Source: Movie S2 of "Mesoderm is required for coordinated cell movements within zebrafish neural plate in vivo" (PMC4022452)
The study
The authors film neural cell movements in living zebrafish embryos with and without mesoderm, the tissue layer beneath the neural plate, to test what part mesoderm plays in neural tube formation.

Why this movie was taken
It is part of the description of untreated wild-type embryos. A single panel shows a transverse confocal view of the left-hand side at the level of the anterior spinal cord. Nuclei are grey; the text points to the H2A-GFP transgenic line, but the related figure legend says H2B-RFP mRNA, so the label is unsure. Dots added by the authors mark chosen nuclei: yellow, neural plate (np); red, underlying mesoderm (mes); blue, overlying enveloping layer (evl). The white arrow marks the embryonic midline. The text cites this movie for about 10.5 to 11.5 hours post fertilization; the methods give 5 min between stacks. No clock or scale bar is seen in the frames shown.

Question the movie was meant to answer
How, if at all, do nuclei in each of the three layers move over time, relative to each other and to the midline?

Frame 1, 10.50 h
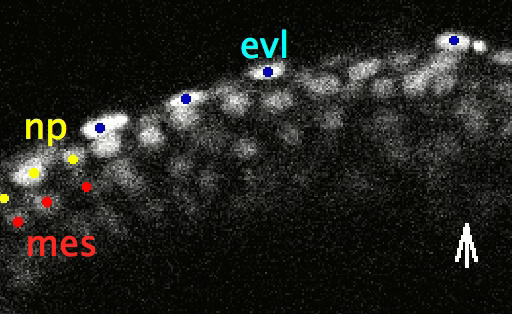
The embryo is beginning to turn a broad neural plate into a neural tube, here at the future anterior spinal cord. Three stacked tissues meet in this half-section: the enveloping layer, a thin epithelial cover; the neural plate beneath it; and mesoderm between plate and yolk. In zebrafish, neural plate and mesodermal cells are known to converge on the midline, where the plate thickens into a solid keel that later opens a lumen. Mesoderm could help by carrying, guiding or providing a substrate for neural cells; tracking the layers together tests whether their movements match, and whether the cover moves with them.

The system is at an early, unfolded stage. Neural nuclei still spread from the lateral region to the midline, several deep in places, under a gently arched surface with no obvious keel. The tracked enveloping nuclei are flattened and bright, as expected of squamous cells, and are scattered from lateral positions to the midline. Three tracked neural nuclei lie far laterally, with three mesodermal nuclei just beneath, a matched start for comparing their travel. The histone label shows chromatin only, so cell outlines and tissue boundaries are inferred; deep nuclei are faint, probably partly from light scattering. One frame cannot yet show movement.

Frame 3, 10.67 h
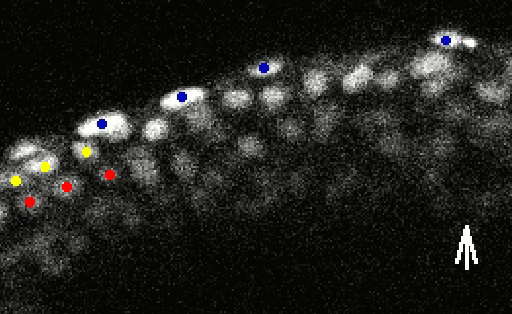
Neural plate and mesoderm are already converging on the midline, while the enveloping layer does not travel with them. All three tracked neural nuclei shift medially and up the slope of the embryo over these ten minutes. The mesodermal nuclei beneath go the same way: the most lateral keeps pace with the neural cells, but the two nearer the midline cover about 1.7 times the distance of the neural nuclei above them, so the mesoderm is ahead for now. Plate nuclei nearer the midline scarcely advance. Enveloping nuclei stay nearly in place or drift slightly away from the midline, and neural nuclei slip past beneath them, so whole-embryo drift cannot explain the difference.

The deep layers therefore slide under a nearly stationary cover. The cover need not be detached: in the zebrafish hindbrain, plate and enveloping layer are in close contact and probably adhere, but weakly enough for the plate to glide past (PMC12509490). Mesoderm could be pulling on the plate through shared matrix, but parallel active migration of both tissues would look similar. A second bright, flattened nucleus now sits above the middle tracked neural nucleus. It lies in line with the enveloping nuclei, so it is probably an unmarked one coming into the section, although a division product is not excluded.

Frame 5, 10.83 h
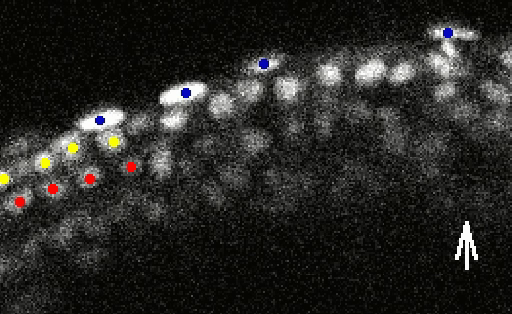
Neural plate and mesoderm keep converging while the enveloping layer holds its place, and the mesoderm's lead proves brief. The three tracked neural nuclei now travel about a quarter farther medially than the mesodermal nuclei beneath them, enough to cancel that lead, so both trios have covered the same distance since 10.50 h. The neural nuclei gain all of this in the first five minutes, after which the layers move at similar rates. The layers look loosely matched, with neither consistently ahead.

Each trio keeps its spacing, so the cells probably move as cohesive groups, and a further tracked nucleus follows laterally in each layer. Neural nuclei nearer the midline advance only about half as far as the lateral ones, which should crowd the plate medially and help build the keel. The leading neural nucleus has passed beneath an almost stationary enveloping nucleus, supporting sliding between them. The bright nucleus above the middle neural cell stays behind, in line with the enveloping nuclei, and fades. It does not converge, so it is probably an enveloping nucleus leaving the section rather than a daughter of the neural cell. Matched motion still cannot show which tissue drives it.

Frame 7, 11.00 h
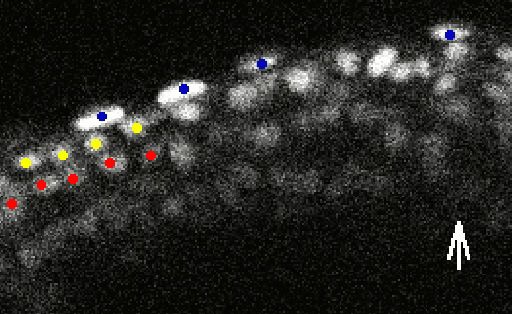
Neural plate and mesoderm now converge almost in lockstep, which strengthens the earlier reading of "loosely matched". The four tracked neural nuclei and the four mesodermal nuclei followed from the last note cover nearly equal medial distances, and both layers advance somewhat faster in the second five minutes. An unmarked deep nucleus just ahead of the mesodermal row moves similarly. Each row keeps its overall length, and a fifth tracked mesodermal nucleus has appeared laterally, so both tissues probably move as cohesive sheets that are coupled or respond to a shared cue. The shared pace still cannot show which drives.

The enveloping layer only jitters in place: the lead neural nucleus has emerged medially from beneath the most lateral enveloping nucleus, and the next has moved under it. Several neural nuclei nearer the midline still advance more slowly, consistent with medial crowding, although no keel is visible. The midline arrow shifts laterally late on, which shortens every layer's distance to it, so the enveloping layer's apparent approach is not migration.

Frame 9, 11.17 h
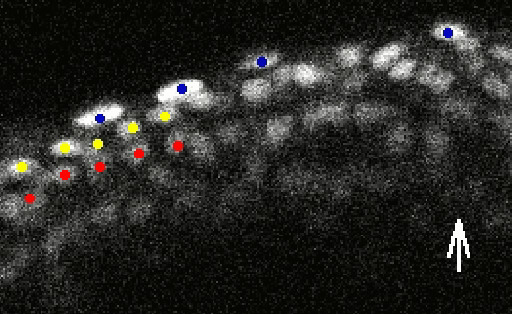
Neural plate and mesoderm keep converging beneath a stationary enveloping layer, but the near-lockstep of the last note does not hold: the four tracked neural nuclei travel about two-fifths farther medially than the five mesodermal nuclei, or about a third farther if the slow, most lateral mesodermal nucleus is left out. Most of that lead comes in the first five minutes, when both layers surge, and then both slow to similar rates. The lead alternates between intervals, and hand-placed dots add some error, so loose coupling fits better than rigid carriage by mesoderm.

The neural row is now shortening slightly because its leading nucleus gains less ground than those behind. Unmarked plate nuclei ahead advance progressively less toward the midline, some barely at all. Lateral cells are therefore probably packing into a slower medial plate, a likely prelude to the keel, though none is evident. The mesodermal row instead lengthens a little because its most lateral nucleus lags.

The lead neural nucleus now reaches beneath the second enveloping nucleus, while the next has emerged from under the first, so sliding continues. A fifth neural nucleus is tracked laterally.

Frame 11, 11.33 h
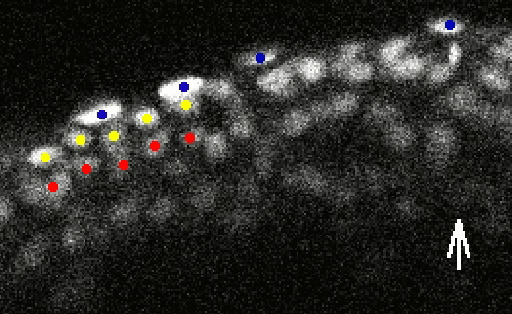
Neural plate and mesoderm converge by nearly equal distances over these ten minutes, but not in step. The five neural nuclei lead in the first five minutes and then slow, while the mesodermal nuclei speed up and draw level. This supports loose coupling or a shared cue better than rigid carriage by mesoderm, though placement error could account for some of the difference.

The mesodermal row now shortens because its lateral cells outpace its leaders, so the earlier lengthening was not a trend. Nor did the lead neural nucleus's slowdown last: it has passed just beyond the centre of the second enveloping nucleus. An unmarked plate nucleus farther medially keeps pace with it and closes on a slower neighbour, as expected if cells are packing medially.

Enveloping nuclei barely move toward the midline, so sliding continues. The one at the midline rises slightly more than the others, perhaps as the plate thickens below, but there is still no clear keel. A narrow, bright nucleus beneath it could be a mitotic plate; separation is not seen.

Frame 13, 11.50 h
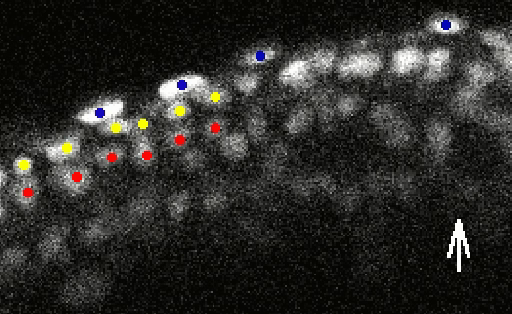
Neural plate and mesoderm continue toward the midline beneath a stationary enveloping layer. The layers move together slowly for five minutes and then both accelerate. The five neural nuclei speed up more and finish about a fifth farther on average, so the leading pair, like the pair behind it, is now stacked at the same distance from the midline. A lead that keeps appearing and fading still favours loose coupling or a shared cue over rigid carriage.

The mesodermal row holds its length, whereas the neural row lengthens slightly because its most lateral tracked nucleus lags. Ahead of it, unmarked plate nuclei advance progressively less toward the midline, consistent with medial packing, but no keel has formed. The lead neural nucleus has emerged from under the second enveloping nucleus and its follower has taken its place, confirming sliding. The suspected mitotic plate becomes thicker and rounder by 11.42 h while staying bright and shifting away from the midline. By 11.50 h it is probably the bright nucleus just lateral, against a neighbour; no daughter pair is resolved, so division remains unproven. Without removing mesoderm, these matched paths cannot show whether it drives the plate.

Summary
The embryo narrows its neural plate, at the future anterior spinal cord, by moving neural plate and mesodermal cells toward the midline beneath a thin enveloping layer. At 10.50 h the tracked neural and mesodermal nuclei lie far laterally. Over the next hour the leading neural nucleus covers nearly two-fifths of its distance to the midline. More cells enter laterally, so each tracked row grows from three nuclei to six. Mesoderm briefly leads (10.67 h), neural cells draw level by 10.83 h, the layers match until 11.00 h, and neural cells then gain in two bursts, just after 11.00 h and just before 11.50 h. By 11.50 h, the three neural nuclei tracked throughout have travelled roughly a tenth farther than their mesodermal counterparts, and the leading pairs are stacked. Enveloping nuclei barely move mediolaterally. All four rise by similar amounts, which weakens my earlier idea that the midline one rose because the plate thickened. Neural nuclei near the midline advance less, probably packing medially. No clear keel forms. The matched paths suggest coupling or a shared cue but do not identify the driver.

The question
Neural plate and mesodermal nuclei move medially along similar paths and distances, whereas enveloping nuclei stay nearly still. The movie answers this clearly for the tracked cells. A stationary enveloping layer over a gliding plate is also reported in the hindbrain, where the two are in close contact and probably weakly adherent (PMC12509490). Comparing 10.50 with 11.50 h shows the overall result; 10.83, 11.00 and 11.33 h show neural nuclei passing beneath enveloping nuclei. From 11.00 h the midline arrow steps back and forth between two nearby positions, which reflects its placement rather than tissue movement and is far smaller than the deep layers' travel. The answer is only partial for small differences: the neural lead is modest, dots are hand-placed, and this is one section of one embryo. The movie does not test whether mesoderm drives neural convergence.

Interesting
1. Neural nuclei move more slowly nearer the midline. Unmarked nuclei ahead of the tracked row advance only about half as far by 10.83 h, and after 11.00 h they gain progressively less ground toward the midline. This could pack the plate before keel formation. I am fairly confident of the gradient, less so of individual identities, since nuclei can leave the section. Membrane labelling with three-dimensional tracking would measure speed, cell density and plate thickness.

2. Mesoderm may slow medially too. The leading tracked mesodermal nucleus closes on an unmarked deep nucleus ahead throughout the hour, roughly halving the gap between them. A shared gradient could reflect a common cue or medial resistance. Confidence is low because that nucleus's tissue is unknown; a mesoderm-specific reporter would settle it.

3. The neural and mesodermal lead alternates. This could mean elastic or slipping attachment, perhaps through matrix, rather than rigid carriage. Confidence is low to moderate, since placement error could contribute. Faster automated tracking in several embryos, then matrix disruption or mesoderm removal, would test whether coupling is real and required.

